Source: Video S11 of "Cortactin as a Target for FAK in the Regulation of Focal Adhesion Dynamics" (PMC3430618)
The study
The authors use mouse embryo fibroblasts lacking FAK, stably given back normal or mutated GFP-tagged FAK, to study how FAK and the actin-binding protein cortactin relate to focal adhesions (sites where the cell attaches to the matrix) and to cell movement.

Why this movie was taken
It belongs to a set combining different FAK forms with different cortactin forms. Here the FAK is A712/713, with two prolines changed to alanine in proline-rich region 2, a site for SH3-domain binding. The cells were also transfected with normal (wild-type) RFP-cortactin. Green is GFP-FAK A712/713, which marks focal adhesions; red is RFP-cortactin. Single merged panel. Cells were plated sparsely on fibronectin-coated glass, serum starved, then given growth medium with 50 ng/ml EGF and filmed by spinning disc confocal microscopy (60X), one image every 2 min for 1 h (31 frames). No clock or scale bar is shown.

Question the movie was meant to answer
In cells with this FAK mutant and added normal cortactin, how do the green adhesions, the red cortactin and the cell itself behave over the hour?

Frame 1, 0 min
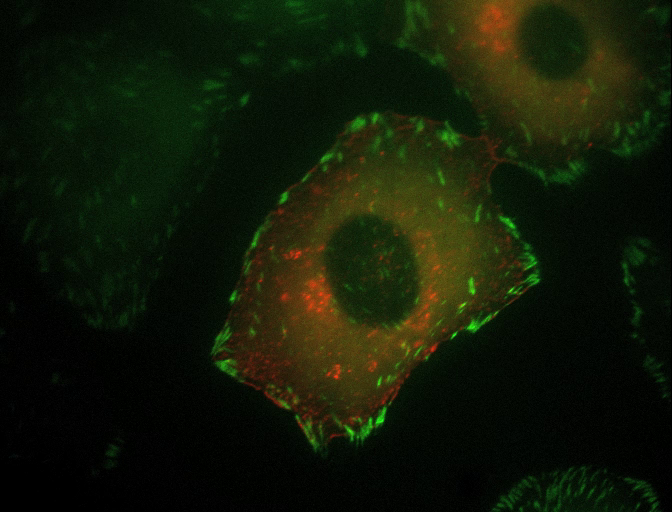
The central fibroblast holds onto fibronectin through integrin-based focal adhesions, where FAK is recruited mainly through its C-terminal targeting domain and helps signal for adhesion turnover. Cortactin binds the Arp2/3 complex and stabilises branched actin, supporting protrusion at the edge and actin at endocytic membranes. Its SH3 domain could link it to proline-rich partners such as FAK. The A712/713 change disrupts one SH3-binding site, which is also known to bind p130Cas, so the movie asks whether adhesions still disassemble and the cell still moves under EGF when wild-type cortactin is supplied.

At the start the cell is well spread and anchored all around, with no obvious front. The mutant FAK still reaches adhesions: elongated plaques crowd the corners and line the margins, with smaller ones under the cell body and nucleus. Inward-curving edges between adhesive corners suggest contractile tension. Cortactin forms a thin rim along parts of the edge, including a branched contact with the neighbouring cell, but no broad lamellipodial band. It also sits in clustered puncta beside the nucleus, probably actin-associated endosomes, and largely apart from the plaques. Both proteins have a diffuse cytoplasmic pool. Several neighbours show FAK adhesions with little or no cortactin signal, a possible within-field comparison.

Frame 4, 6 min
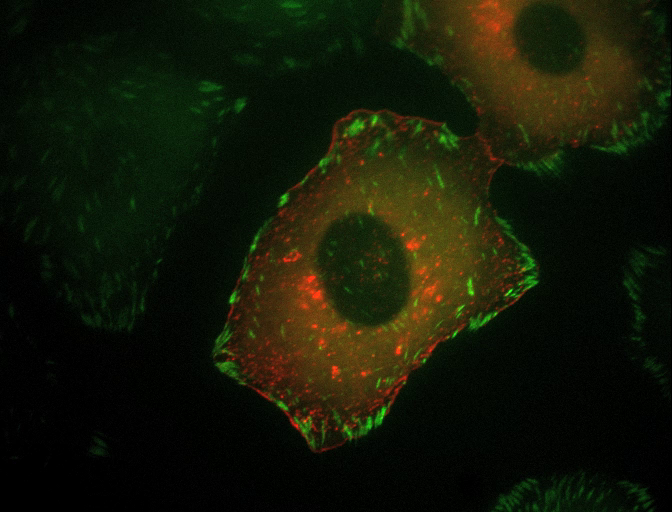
The cell begins probing outward by building branched actin at its edge while most of its adhesions hold. Cortactin strengthens into a more continuous rim, clearest by 4 min. At the corner facing the open space near its neighbour, membrane bulges outward from 2 min, leaving plaques that had sat at the margin slightly behind a cortactin-lined front. A smaller advance appears at the opposite tip. This fits Arp2/3-driven protrusion, probably EGF-stimulated through Rac, although there is no pre-EGF baseline.

Cortactin puncta also grow brighter and cluster on both sides of the nucleus, one group forming a small ring. This could reflect actin assembly on endosomes, perhaps carrying internalised receptor, though a focus shift may add to the brightening.

Most FAK plaques keep their positions, including those under the nucleus, so the mutant-FAK adhesions show little turnover yet. The cell reshapes locally without translocating, and its contact with the neighbour persists.

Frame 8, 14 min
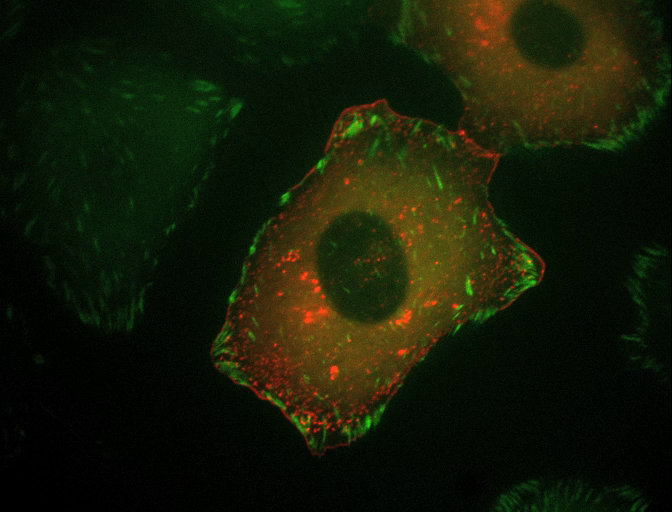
The cell now protrudes at several corners at once, still without choosing a front. At the corner facing open space away from the neighbour, the membrane moves past its FAK plaques from about 8 min, and a cortactin-lined crescent persists ahead of them, as expected if Arp2/3-driven actin is extending a small lamellipodium. The top corner sharpens into a tip.

Adhesion turnover becomes selective, updating the earlier picture of little change: plaques near the neighbour contact and some along the lower flank fade, while others, including long ones inside the cell, stay put. So the mutant FAK does not lock every adhesion in place, although focus could contribute to the fading. The neighbour draws its facing margin back and loses plaques there, while cortactin strengthens along the contact.

The large cortactin cluster against the nucleus breaks up and re-forms within minutes, as mobile endosomes might. A smaller cluster farther out on the same side and another below the nucleus keep their places, so not all of these structures are equally mobile. Cortactin spots also brighten among the plaques of the bottom and side corners, possibly endocytic sites. The nucleus barely moves.

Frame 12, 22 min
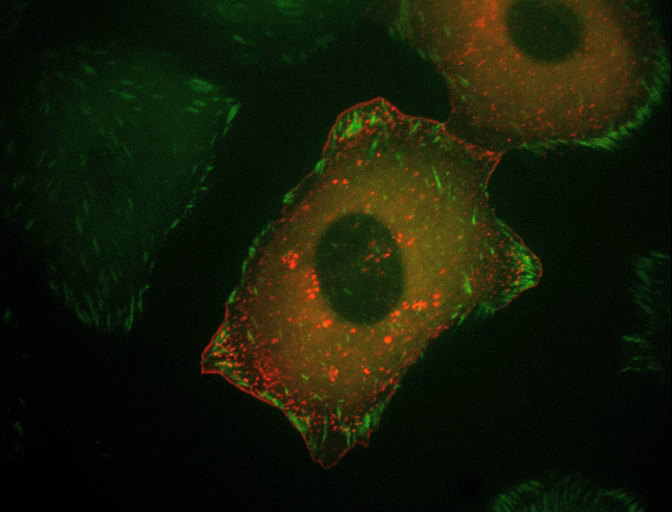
The cell shifts its main protrusion to the two corners farthest from the touching neighbour, while the side corner that led earlier stalls and its cortactin rim thins. One far corner pushes out a pointed, cortactin-lined tip, mostly between 16 and 20 min; the other extends more gradually and gains a second small spike by 22 min. Such switching suggests competing sites of Arp2/3 activity without stable polarity, since the nucleus stays nearly in place.

Behind the pointed tip, long marginal FAK plaques give way to smaller ones among cortactin puncta, and plaques fade along the adjoining flank. Adhesions therefore remodel where the edge advances, although long interior plaques persist. The dense puncta there may be endocytic actin sites on the ventral membrane; about a quarter of the puncta in the two far corners overlap a plaque, only a little more than nearby positions do, so they show no clear preference for adhesions.

The outlying cluster beside the nucleus and the one below it still hold position while their puncta rearrange, unlike the cluster against the nucleus.

The neighbour's margin spreads along this cell, lengthening their contact.

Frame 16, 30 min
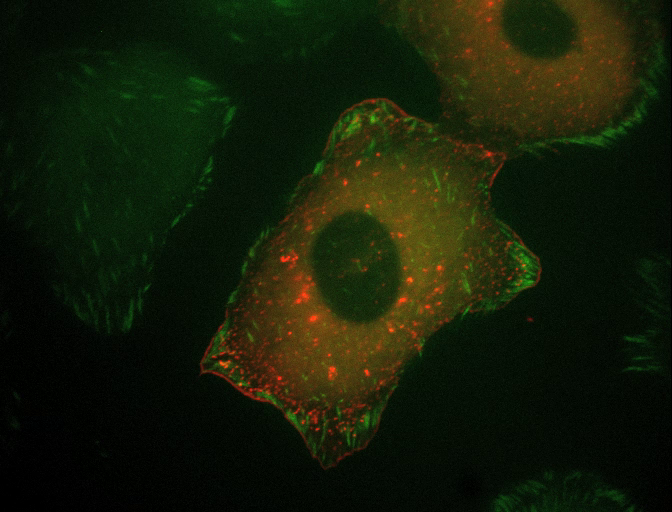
The cell pauses its outward advance and consolidates what it has gained. The bottom corner holds its reach, and the notch between its two spikes fills in by about 24-26 min to give a smoother cortactin-lined edge. FAK plaques remain behind that edge, probably resisting tension as branched actin assembly slows. The pointed corner instead gives a little back: its blunt front withdraws at 24 min and a thin, faint thread is left pointing outward, longest at 28 min. It could be a retraction fibre still held to the matrix or a short filopodium.

The flanks draw in slightly too. The margin between the side and bottom corners becomes more concave, leaving a small spike tipped by a FAK plaque from about 28 min, as expected if actomyosin pulls membrane between anchored points. Plaques on the upper part of the opposite flank also fade. With the corners nearly fixed and the nucleus in place, this is reshaping, not migration.

Cortactin clusters beside and below the nucleus persist, but the row on the side facing the side corner disperses by 26-28 min, so stability varies between clusters. At the pointed far corner, a few cortactin streaks now appear to overlap FAK, though this could be two structures lying close together.

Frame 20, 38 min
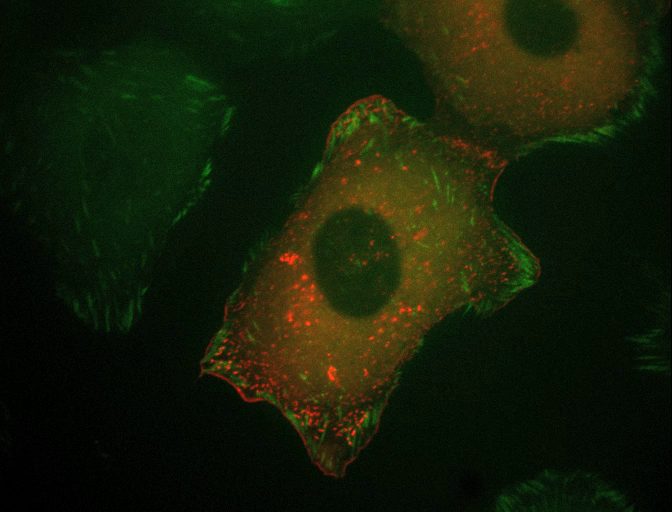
The cell resumes modest protrusion after its pause, again only at the far corners. The bottom tip steps forward at about 34 min and becomes blunter by 38 min. Its older FAK plaques stay behind, but short new FAK streaks appear in the freshly covered lobe from about 34 min and strengthen by 38 min, so the mutant FAK joins adhesions that form under new membrane. Beside the pointed corner, which again carries a faint thread, cortactin thickens along a bulge in the margin, and a small cortactin-lined bump appears on the adjoining flank at 38 min. Each probably marks a local burst of Arp2/3-driven actin assembly, too limited to establish a front; the nucleus and side corner stay put.

Plaques along the flank between the top and pointed corners fade further, more than those at the corners. Cortactin puncta become brighter among the bottom-corner plaques, most clearly at 38 min, and gather near the neighbour contact. They lie mostly beside FAK rather than on it, so they may be endocytic actin sites, though 36 min is dimmer overall and focus may contribute. Near the nucleus, one cluster persists while the one next to it disperses into separate puncta by 36-38 min, consistent with mobile endosomes.

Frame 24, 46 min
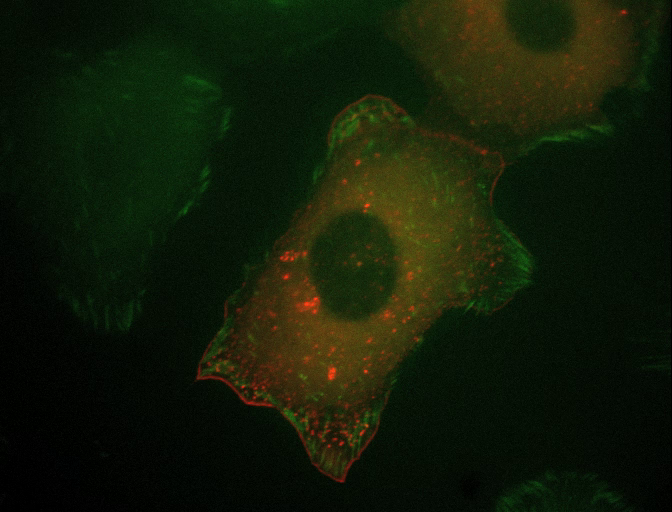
The cell pulls in its sides while its far corners keep working. The flank between the top and pointed corners withdraws, mostly from about 42 min, leaving small points where the last FAK plaques linger. This looks like adhesion loss letting actomyosin tension draw the edge inward. The side corner also draws back slightly.

Cortactin puncta become sparse at the side corner, top corner and neighbour contact, leaving a smoother cortactin line along the contact. The bottom and pointed corners keep about as many puncta as before, though they look dimmer at 44-46 min, when the whole image loses contrast. If the puncta are endocytic sites, fewer may now be forming on the retreating side. Softer FAK plaques suggest that focus contributes, although the rim of the far corners stays sharp.

Protrusion remains small: the bottom tip creeps outward and becomes pointed again, and the new FAK streaks beneath it become a parallel set. Some lower-flank and interior plaques weaken, but the main corner groups persist, so adhesions still anchor a cell that reshapes without its nucleus travelling.

Scattered cortactin puncta beside the nucleus gather into a compact cluster by 46 min, as mobile endosomes might, while the upper cluster loosens and the lower one persists. The neighbour retracts part of its outer margin, losing FAK plaques there.

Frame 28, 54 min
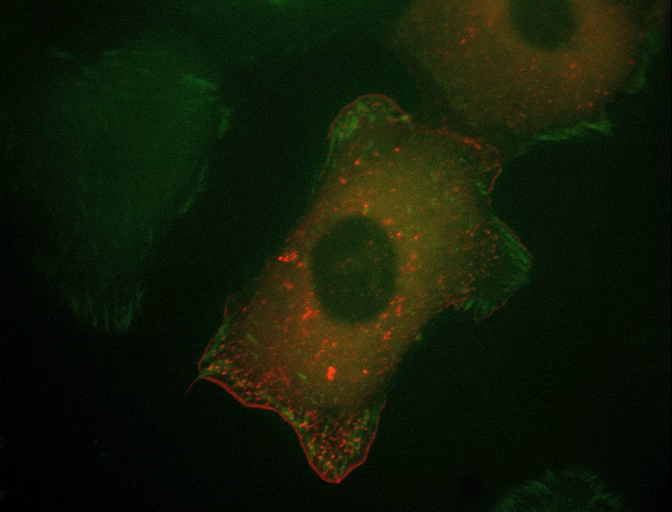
The cell strengthens branched actin round its bottom lobe: the cortactin rim there brightens, most clearly by 52-54 min, while the rim between the pointed and bottom corners stays strong and steady. The bottom tip broadens from a point into a rounded lobe, with little net advance. From about 48 min the thin process at the pointed corner grows longer and carries more cortactin. Because it now reaches beyond where the earlier faint threads ended, it is probably extending like a filopodium rather than being only a retraction fibre.

Ventral cortactin puncta spread toward the bottom edge by 52-54 min, into the zone of newer FAK streaks. They interleave with plaques, some possibly overlapping, so endocytic actin remains only one explanation. The pointed corner keeps a similar number of puncta.

Both flanks continue to draw in beside the nucleus, narrowing the cell, as actomyosin tension would do where plaques have faded. The compact cluster beside the nucleus disperses again, while the upper and lower clusters persist. At the end of the neighbour contact, the cortactin line rounds into a small loop, perhaps a membrane fold as the contact loosens. Many corner plaques remain and the nucleus stays put, so the cell still reshapes without migrating.

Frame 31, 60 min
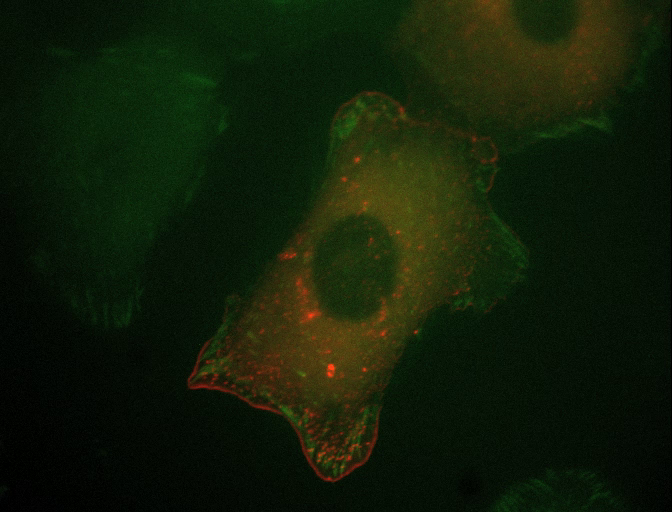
The cell ends the hour by replacing the thin process at its pointed corner with a broader protrusion. The process shortens by 56 min, then cortactin-lined membrane fills in along its base and adjoining flank, carrying the corner almost to the former process tip by 58 min, where it holds. FAK plaques stay behind this front, as expected if Arp2/3-driven actin widens the protrusion before adhesions form beneath it. The process may have guided the advance, but threads sat at this corner on and off for half an hour without one, so the order alone does not show it.

The bottom lobe stalls, keeping its rim, plaques and interleaved cortactin puncta, while puncta thin out at the side corner and dim at the pointed corner. Side-corner plaques also dim as that corner draws back, although focus may contribute. At the neighbour contact, the cortactin loop tightens by 60 min, perhaps a ruffle folding over.

The lower perinuclear cluster persists again. Over the hour, adhesions remodelled selectively and edges protruded, but the nucleus moved only about a tenth of its length; one cell cannot show whether the FAK mutation caused this.

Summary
The cell holds fibronectin through integrin adhesions containing mutant FAK, while cortactin, known to stabilise Arp2/3-built branched actin, lines its protruding edges. At 0 min the cell is anchored all round with a thin cortactin rim. By 14 min, probably in response to EGF, the rim strengthens and several corners push past their plaques. Protrusion shifts to the two corners farthest from the touching neighbour by 22 min, pauses by 30 min and resumes weakly by 38 min, when new FAK streaks form under the advancing bottom lobe. The pointed corner carries faint threads on and off from 24 min; one lengthens from 48 min and is followed by a broader advance by 58 min. The flanks pull in, most clearly after about 40 min and probably through actomyosin tension, and the side corner draws back by about a fifth of a nuclear length, so the cell ends narrower with longer lower corners. Plaques along the upper flank opposite the side corner largely disappear, whereas groups at the far corners persist or are replaced. Cortactin puncta gather early at the corners, then thin out at the side corner while staying dense at the bottom. The bottom tip gains about a third of a nuclear length but the nucleus shifts only about a tenth, so the cell reshapes without clearly migrating.

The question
The movie answers this partly. Mutant FAK reaches adhesions, which remodel selectively: far-corner plaques stay visible and new ones form under the bottom lobe, while flank plaques fade (compare 0, 30 and 46 min). Cortactin concentrates in edge rims, ventral puncta and perinuclear clusters, mostly beside FAK rather than on it (14, 30 and 60 min). The cell extends its far corners but travels little (0 against 60 min). Adhesion lifetimes remain uncertain because plaques dim everywhere, including in neighbours. The diffuse FAK pool hardly dims, so bleaching alone does not explain this; a focus change, real disassembly or both must contribute. With one main cell and no pre-EGF frames, neither the mutation nor the added cortactin can be held responsible. In the companion movie with wild-type FAK and wild-type cortactin, the cell pulled in and rounded up, but that is also a single cell.

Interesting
First, cortactin puncta interleave with FAK plaques at the bottom corner, some forming aligned streaks by 60 min. They could be endocytic actin sites, possibly removing integrins, or actin linked to adhesions, since cortactin's SH3 domain is known to bind FAK's proline-rich regions [PMC3245448]. Roughly a quarter of the puncta in the far corners overlap FAK, slightly more than nearby positions do, but signal mixing between the merged channels could produce that excess. I am confident of the proximity, but not of its function. Clathrin and dynamin markers in TIRF, with dynamin inhibition, would help separate these.

Second, the cortactin cluster below the nucleus and a smaller one to its side keep their places from 0 to 60 min while the cluster against the nucleus repeatedly disperses and re-forms. They may be tethered endosome groups; overexpression aggregates are an alternative. I am fairly sure of their persistence, not their identity. Rab5, Rab7 and WASH markers, EGF uptake and endogenous cortactin staining would test this.

Third, the far edge keeps a strong cortactin rim, while the neighbour contact thins and rounds into a loop between about 48 and 60 min. Contact could bias protrusion away from the neighbour, but this is one cell, so my confidence is low. Comparing Rac activity and rim position in isolated and touching cells would test it.

